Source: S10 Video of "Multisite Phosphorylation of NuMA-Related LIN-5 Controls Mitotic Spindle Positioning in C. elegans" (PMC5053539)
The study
The authors change phosphorylated amino acids of LIN-5 (related to NuMA in mammals) in the nematode Caenorhabditis elegans, and test what this does to cell division, spindle behaviour and the motor protein dynein.

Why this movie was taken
It is the wild-type control for movies of the meiotic spindle in LIN-5-depleted and LIN-5 mutant embryos. An embryo carrying GFP::tubulin (labels microtubules) and mCherry::DHC-1 (dynein heavy chain) was dissected from an adult and filmed live by wide-field microscopy with a 100x lens at 20°C. Only the GFP::tubulin channel is shown, in grey, in one unprocessed panel; the caption says it shows the meiotic spindle. Anterior is to the left. Frames are 10 s apart; there are about 36, and no clock is printed. No scale bar is given. The caption mentions no RNAi for this embryo, and does not say whether this is meiosis I or II.

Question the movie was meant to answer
What do the shape, orientation and position of the tubulin-labelled meiotic spindle do over time in a wild-type embryo?

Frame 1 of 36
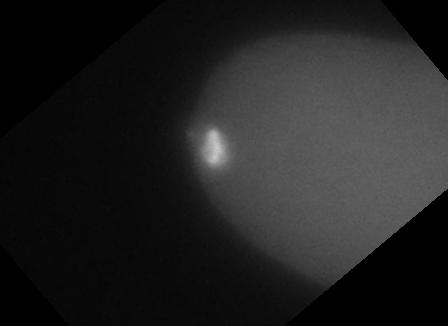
The fertilised C. elegans egg is completing its maternal meiotic divisions, using a small spindle held at the anterior cortex. Oocytes lack centrosomes, so chromatin, motors and crosslinkers organise the microtubules into a bipolar array. In wild-type embryos studied elsewhere, the metaphase spindle lies parallel to the cortex, then shortens and turns one pole toward it as APC/C activity promotes anaphase. LIN-5, with ASPM-1 and calmodulin, brings dynein to the poles for this rotation, which lets one chromosome set be discarded in a polar body while the egg keeps almost all its cytoplasm. This control shows the normal sequence against which LIN-5 loss or mutation can be judged.

Here the spindle is already compact and cortical, with GFP::tubulin concentrated in one dense body at the anterior tip and unassembled tubulin probably giving the diffuse cytoplasmic signal. Its long axis runs roughly parallel to the nearby cortex, so it has not rotated; this fits metaphase, though chromosomes are unlabelled. One end is narrower than the other, perhaps because the spindle is tilted in depth or its poles are unequally focused. A faint tubulin patch at the cell edge beside it could be a first polar body remnant, hinting at meiosis II, but this is uncertain.

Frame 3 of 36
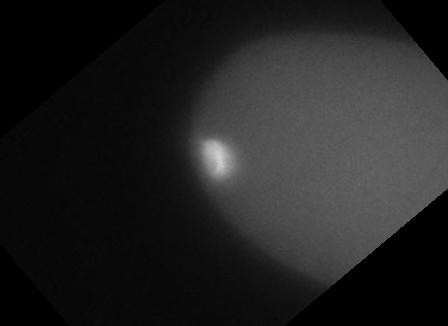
The spindle shifts and turns slightly as a unit while staying at the anterior cortex, and it has not yet made its anaphase rotation. Over about 20 s the tubulin-labelled body moves a short way along the cortex while the egg outline stays nearly in place. Its long axis tilts so that one end approaches the cell edge, but the cortex slopes the same way here, so the spindle still lies roughly parallel to it.

The array also becomes about a fifth wider and less tapered without shortening, which argues against the compaction that precedes rotation in other wild-type embryos. Its total GFP::tubulin rises by roughly 15% while the cytoplasm stays level, so it may be adding microtubules, as a spindle still assembling would. Rolling or tilting in depth, or a focus change, could explain part of the new shape. Small drifts like this could come from cytoplasmic flow or from kinesin-1, which helps hold meiotic spindles at the cortex in other work; neither is visible here. The faint cortical patch remains beside the near end of the spindle, and its identity as a polar body remnant is unsettled.

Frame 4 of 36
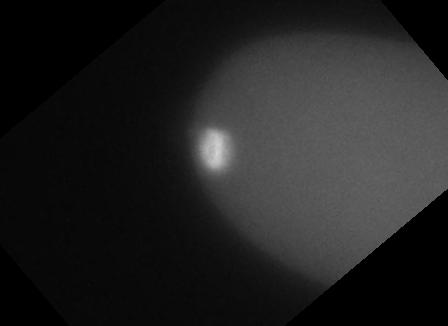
The spindle is still sliding and rocking at the anterior cortex as one body, and its long axis still runs along the cortex. In 10 s the tubulin-labelled array moves a fraction of its own length along the egg edge, while the edge itself hardly moves. The tilt seen in the last frame reverses as the spindle comes to lie alongside the egg's tip. That reversal makes the tilt a wobble of a loosely held spindle, not the start of dynein-driven rotation. Cytoplasmic streaming may be pushing it, but no tracer shows the flow.

The array is now a more even, blunt-ended barrel, slightly longer and wider, and its total GFP::tubulin rises by about another tenth. It is therefore probably still gaining microtubules, with no sign of pre-anaphase compaction. Its interior is slightly dimmer than the flanking microtubules, probably where chromosomes exclude tubulin, although a change in depth or focus could look the same. The cortical patch is fainter but still just visible beside the spindle, so it remains weak evidence for a polar body remnant and meiosis II.

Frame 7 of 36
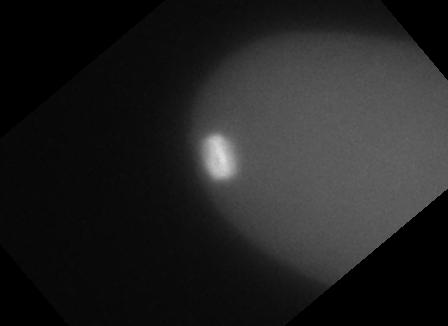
The spindle is still growing in length before any rotation: over 30 s it slides a little further along the anterior cortex, turns modestly and lengthens by about 15%. Its axis first leans slightly one way, then swings back over the next 20 s so that the end farther from the egg's tip points inward. The cortex curves in the same direction there, so the spindle is following the surface, not yet driving one pole toward it.

The array looks slimmer only because it is longer; its width hardly changes. Its total GFP::tubulin also rises by about a tenth, continuing the gain since the start, while the cytoplasm stays level. Net microtubule assembly explains both trends, although settling flatter in the focal plane could add to them. A brighter tubulin streak runs lengthwise through it, probably overlapping microtubule bundles. The central dim region is not distinct now, so a chromosome-filled interior stays unproven. Continued cortical attachment with a mobile axis fits a loosely tethered spindle, but the tether itself is unlabelled.

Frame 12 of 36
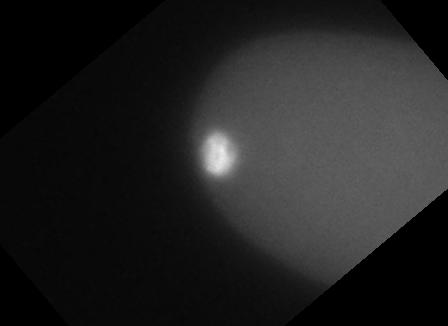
The spindle changes shape without clearly compacting, and its axis still runs along the cortex. Over 50 s the tubulin-labelled array goes from a tilted, slim barrel to an oval about a tenth shorter and a tenth wider, so its projected area is unchanged. It first loses its tilt, coming to lie along the anterior tip, and then rounds up over the last 20 to 30 s. In other wild-type embryos, APC/C-dependent shortening comes before LIN-5 and dynein act at the poles to turn the spindle. Here total GFP::tubulin still creeps upward, and the same embryo's mCherry::DHC-1 channel shows dynein spread over the whole spindle with no polar bands. A small roll in depth, or bundles spreading sideways, is therefore more likely than the start of compaction.

A dim line now runs lengthwise between brighter flanks. It may be a gap between microtubule bundles, or a channel occupied by chromosomes, which bundles flank in *C. elegans* meiosis. The side facing the cytoplasm bulges slightly at the end, perhaps from bundles rearranging, but neither pole has moved decisively toward the cortex.

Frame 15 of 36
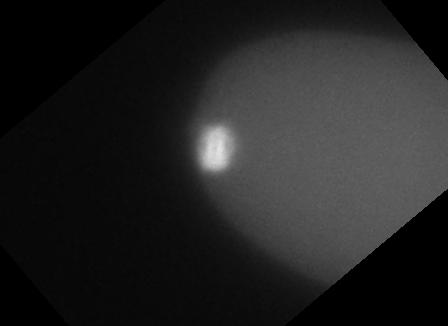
The spindle is not compacting: over 30 s it lengthens by about 8%, narrows slightly and stays parallel to the anterior cortex. This is small rolling or reshaping of a pre-rotation spindle, while its total GFP::tubulin still rises by a few per cent.

The tubulin-labelled array changes from an oval with a bulging cytoplasmic side into a straighter, blunt-ended barrel, mostly within 20 s. Lengthwise streaks separated by dimmer lines now run most of its length, as expected for parallel microtubule bundles. The dim lines could be chromosome-filled channels, but without a chromosome marker they could equally be gaps between bundles. Broad ends fit an acentrosomal spindle whose poles are not tightly focused.

The whole spindle also slips a little along the cortex, and its axis leans slightly at the end. This is no more than its earlier rocking, so it gives no evidence yet of dynein-driven rotation.

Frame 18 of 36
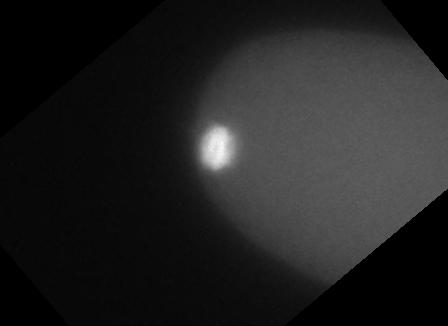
The spindle is still gaining tubulin while lying parallel to the anterior cortex, and it has barely begun to shorten. Over 30 s its total GFP::tubulin rises by about a tenth while the cytoplasm does not, so a brighter exposure is unlikely. Its projected area stays the same, with length down about 6% and width up about 5%, so added microtubules explain the denser signal better than packing the same ones into less space. A small improvement in focus could contribute. In other wild-type embryos the spindle holds a steady length before APC-dependent shortening begins (PMC10775986), and this spindle is probably near the end of that phase.

The blunt barrel also becomes a rounded oval with narrower ends. This might reflect motors gathering microtubules toward the poles, but the outline changes unevenly, with one end broad again 10 s before the last frame, so rolling in depth remains possible. The lengthwise streaks are now less distinct, as denser bundles would be. Neither pole has turned toward the cortex, so there is still no sign of dynein-driven rotation.

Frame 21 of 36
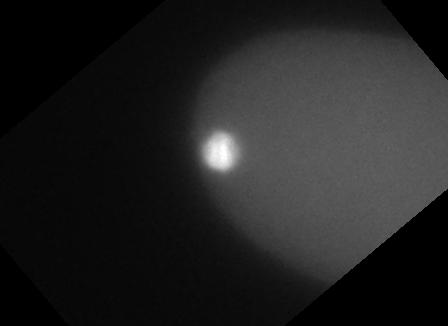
The spindle is now probably compacting: its pole-to-pole length falls steadily over 30 s, by roughly a tenth, while its width holds or grows slightly. This trend has continued from the denser, slightly shorter array of frame 18, so it supports true shortening more than the earlier fluctuations did. The tubulin signal stays intense as the barrel becomes almost round, as expected if the microtubules are packed into a shorter array. APC/C-dependent shortening in other wild-type embryos produces this shape before dynein turns the spindle, but APC/C activity is not visible here.

The brighter lengthwise streaks still run nearly parallel to the cortex, so the bundles have not rotated toward it. Their slight change of lean is within the earlier rocking. A spindle tipping in depth would also look shorter, and because rotation can occur partly along the viewing axis, early rotation cannot be ruled out. The persistent streaks argue against a fully end-on view.

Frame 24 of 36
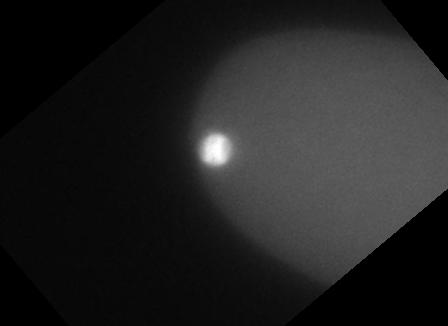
The spindle is now compacting clearly: over 30 s its length along the cortex falls by about an eighth, mostly in the first 10 s, and its width by 5 to 10%, leaving a nearly circular body. Its total GFP::tubulin falls by about a tenth while the core stays very bright. Microtubules are therefore probably being lost overall while the remainder pack more densely, and tipping in depth alone is a weaker explanation because it should not remove signal. Motors sliding bundles together and disassembly at microtubule ends could both contribute, but neither is resolved here.

With length and width nearly equal, the outline barely reveals the spindle's axis, but faint internal streaks still run along the anterior cortex. The same embryo's mCherry::DHC-1 channel confirms this: dynein, until now spread over the spindle, gathers in two polar bands joined by a line within about 5° of the cortex. Dynein thus reaches the poles before they turn, as its role in rotation would require. The spindle's centre also comes nearer the cortex by about an eighth of its length while the egg edge shows no net shift, though what moves it is not visible.

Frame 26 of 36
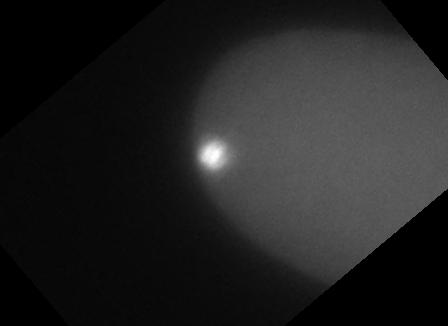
The spindle has begun its rotation: its inner microtubule bundles turn by about 30° in 20 s, out of line with the cortex. The lengthwise streaks, which ran along the anterior cortex, lean about 10° after 10 s and lie clearly oblique after 20 s, so that one end points to the nearby egg surface and the other into the cytoplasm. The same embryo's mCherry::DHC-1 channel shows the turn directly. Dynein marks both poles, and the line joining them swings in the same direction, from nearly parallel to the cortex to about 40° from it. Pole-bound dynein pulling the spindle round fits this, and in other work LIN-5 targets dynein to oocyte spindle poles to promote rotation (PMC8963883), although force itself is not seen.

The tubulin-labelled array also looks smaller and soft-edged, with a diffuse halo, mostly in the last 10 s. The two dynein bands stay about as far apart as before, so focus or tilt probably exaggerates the apparent loss of size. The spindle's centre continues to approach the cortex. No separation into two halves is visible.

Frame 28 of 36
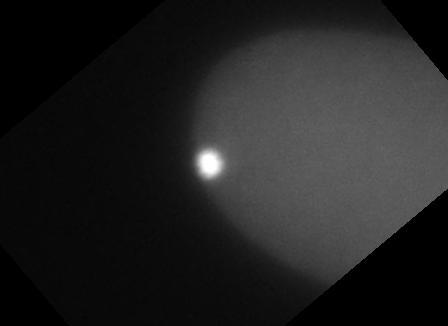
The spindle goes on rotating as a dense, almost spherical body. The same embryo's mCherry::DHC-1 channel shows the line between the dynein-rich poles swinging over 20 s from about 40° to more than 70° from the cortex, with the inner pole more heavily loaded with dynein than the cortical one. The tubulin outline cannot show this turn, because it is nearly round and its oblique streaks are lost in an evenly bright, saturated core. A near-spherical spindle can turn without its outline changing much.

The GFP::tubulin core brightens in two steps while the cytoplasm stays level, and the halo of frame 26 shrinks as the edge sharpens. Much of this is probably a return to focus, because total signal rises only slightly. By the end the body is slightly wider across its poles than from pole to pole, so it is very short indeed.

Mostly in the last 10 s, the spindle also slips along the cortex by about a third of its diameter while the egg edge hardly moves. It also closes most of the gap to the egg surface, bringing the cortical pole almost against it. There is no separation into two halves.

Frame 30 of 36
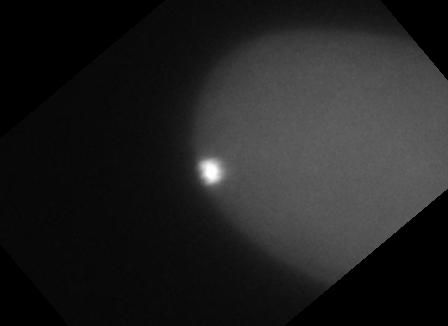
The spindle completes its rotation and keeps shortening, now along an axis that stands nearly perpendicular to the cortex. The same embryo's mCherry::DHC-1 channel places the poles about 80° from the surface, one against the cortex and one facing the cytoplasm, and polar dynein is already dimming. The tubulin body is therefore slightly wider than it is long: its longer dimension, parallel to the cortex, is the spindle's width. In 20 s it loses about a fifth in pole-to-pole length, somewhat less in width, and about a fifth of its total GFP::tubulin.

This fits anaphase A, during which other wild-type spindles continue to shorten (PMC10775986) and polar microtubules depolymerise (PMC5684144). The brightest GFP::tubulin lies toward the cytoplasm, and a shallow notch deepens in the cortex-facing side. It lies near the cortical pole, so it could be local microtubule loss there, a gap between bundles, or a place where chromosomes exclude tubulin. The dimmer rim might come from a focus change, though blur alone would not produce a notch. The spindle slides further along the cortex, mostly in the first 10 s, and no two separating halves are visible.

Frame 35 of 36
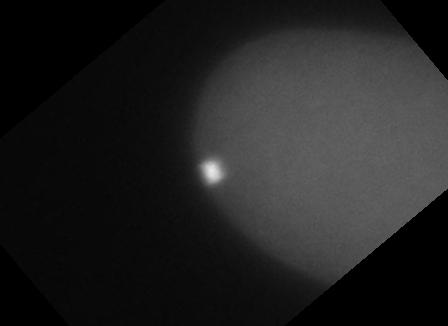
The rotated spindle shortens to its minimum and goes on losing microtubules, as spindles do in early anaphase in other wild-type embryos. Over 50 s its total GFP::tubulin falls in every frame, by over a quarter in all, while the cytoplasm stays level. Peak brightness drops mostly in the last 30 s, but saturation probably hid its earlier decline. The body also becomes about a sixth shorter from pole to pole and slightly narrower, mostly in the first 30 s, after which its length is nearly steady. Bleaching alone should also dim the cytoplasm, and defocus should broaden the outline instead of shrinking it.

The spindle remains a short plate, longer along the cortex than across it, with blunter corners by the end. Since the dynein-marked poles had already turned to face the cortex and the cytoplasm, this is a rotated spindle that is wider than it is long. Polar mCherry::DHC-1 fades almost to background in the same embryo while cytoplasmic dynein does not, so dynein leaves the poles once rotation is done. The notch fills within 10 s, so it was probably not a lasting loss of one pole. The spindle stays in place, and neither separating halves nor polar body extrusion is visible.

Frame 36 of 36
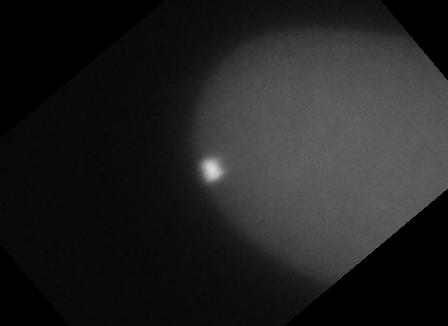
The spindle ends the movie very short, already rotated and held at the anterior cortex, probably in early anaphase, with little change in the last 10 s. Its GFP::tubulin dims slightly while the cytoplasm does not, which continues the recent loss of signal and fits gradual microtubule disassembly, but a step this small could also be focus drift. The body becomes a little squarer, its longer side still lying along the cortex. The spindle also shifts very slightly along the cortex, within its earlier wobble.

Overall, this wild-type spindle gains tubulin while rocking parallel to the cortex, then shortens, loses tubulin and turns. The tubulin outline alone hides most of the turn, but bundles that lean at frame 26 and the dynein-marked poles of the same embryo show it, over about 60 s between frames 24 and 30. In the study's LIN-5-depleted embryo, tubulin rises and falls and the spindle shortens similarly, but dynein forms no polar bands and the final short plate stands across the cortex instead of along it. That contrast fits LIN-5 being needed for rotation and not for shortening. Chromosome separation and polar body extrusion are not seen before the recording stops.

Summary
The egg holds its acentrosomal spindle at the anterior cortex, where one chromosome set can be discarded in a small polar body. Motors and crosslinkers organise the microtubules, and LIN-5 and dynein turn the shortened spindle at anaphase in other wild-type embryos. From 0 to about 170 s (frames 1-18), this spindle lies mostly parallel to the surface while rocking and sliding. It lengthens until about 60 s, and its total GFP::tubulin rises to nearly twice the starting value by 160-190 s, probably by net assembly. From about 170 s it shortens into a nearly round body, and after about 190 s total tubulin falls. Between about 230 and 290 s (frames 24-30) it rotates. Its bundles visibly lean at frame 26, and the same embryo's dynein channel shows the poles swinging from parallel to nearly perpendicular to the cortex. It then shrinks to a plate about a third of its greatest pole-to-pole length, with about 40% of its peak tubulin, probably in early anaphase. Chromosome separation and polar body extrusion are not seen.

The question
Position is clear: the spindle stays at the anterior cortex throughout, slipping along it and moving closer to the surface as it rotates (frames 1, 7, 21, 28 and 36). Shape is clear: a barrel at frame 7, broader and rounder by frame 21, almost spherical by frame 28, and a short plate wider than long by frame 36. Orientation is clear early, when the long axis runs along the cortex, and at frame 26, when the streaks are oblique. Saturation and the round outline hide it at frame 28. The companion mCherry::DHC-1 recording fills this gap, with pole axes about 5° from the cortex at frame 24, about 40° at frame 26, over 70° at frame 28 and about 80° at frame 30. The later plate lying along the cortex is thus a rotated spindle seen from the side. Meiosis I and II cannot be distinguished for certain.

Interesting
First, dynein gathers at both poles by frames 23-24, just before they turn, and fades from them once rotation is done. In the LIN-5-depleted embryo dynein makes no such bands, and the spindle shortens but its final plate stands across the cortex. This fits LIN-5 bringing dynein to the poles for rotation, with shortening independent of it. I am confident of the timing, less so of the cause from one embryo each. Removing LIN-5 acutely after shortening begins would test it.

Second, total tubulin almost doubles and then falls by more than half, while the cytoplasm stays level. The LIN-5-depleted embryo does much the same, so this is probably a normal cycle of assembly and disassembly and not focus drift. I am moderately sure. Unsaturated confocal stacks would measure total polymer, and photobleached marks would separate sliding from turnover.

Third, a faint tubulin patch beside the spindle at frame 1 fades by frame 7, while the spindle is still growing. It could be a first polar body remnant, which would suggest meiosis II, or microtubules outside the spindle. My confidence is low. Membrane and histone markers, filmed from meiosis I, would identify it.

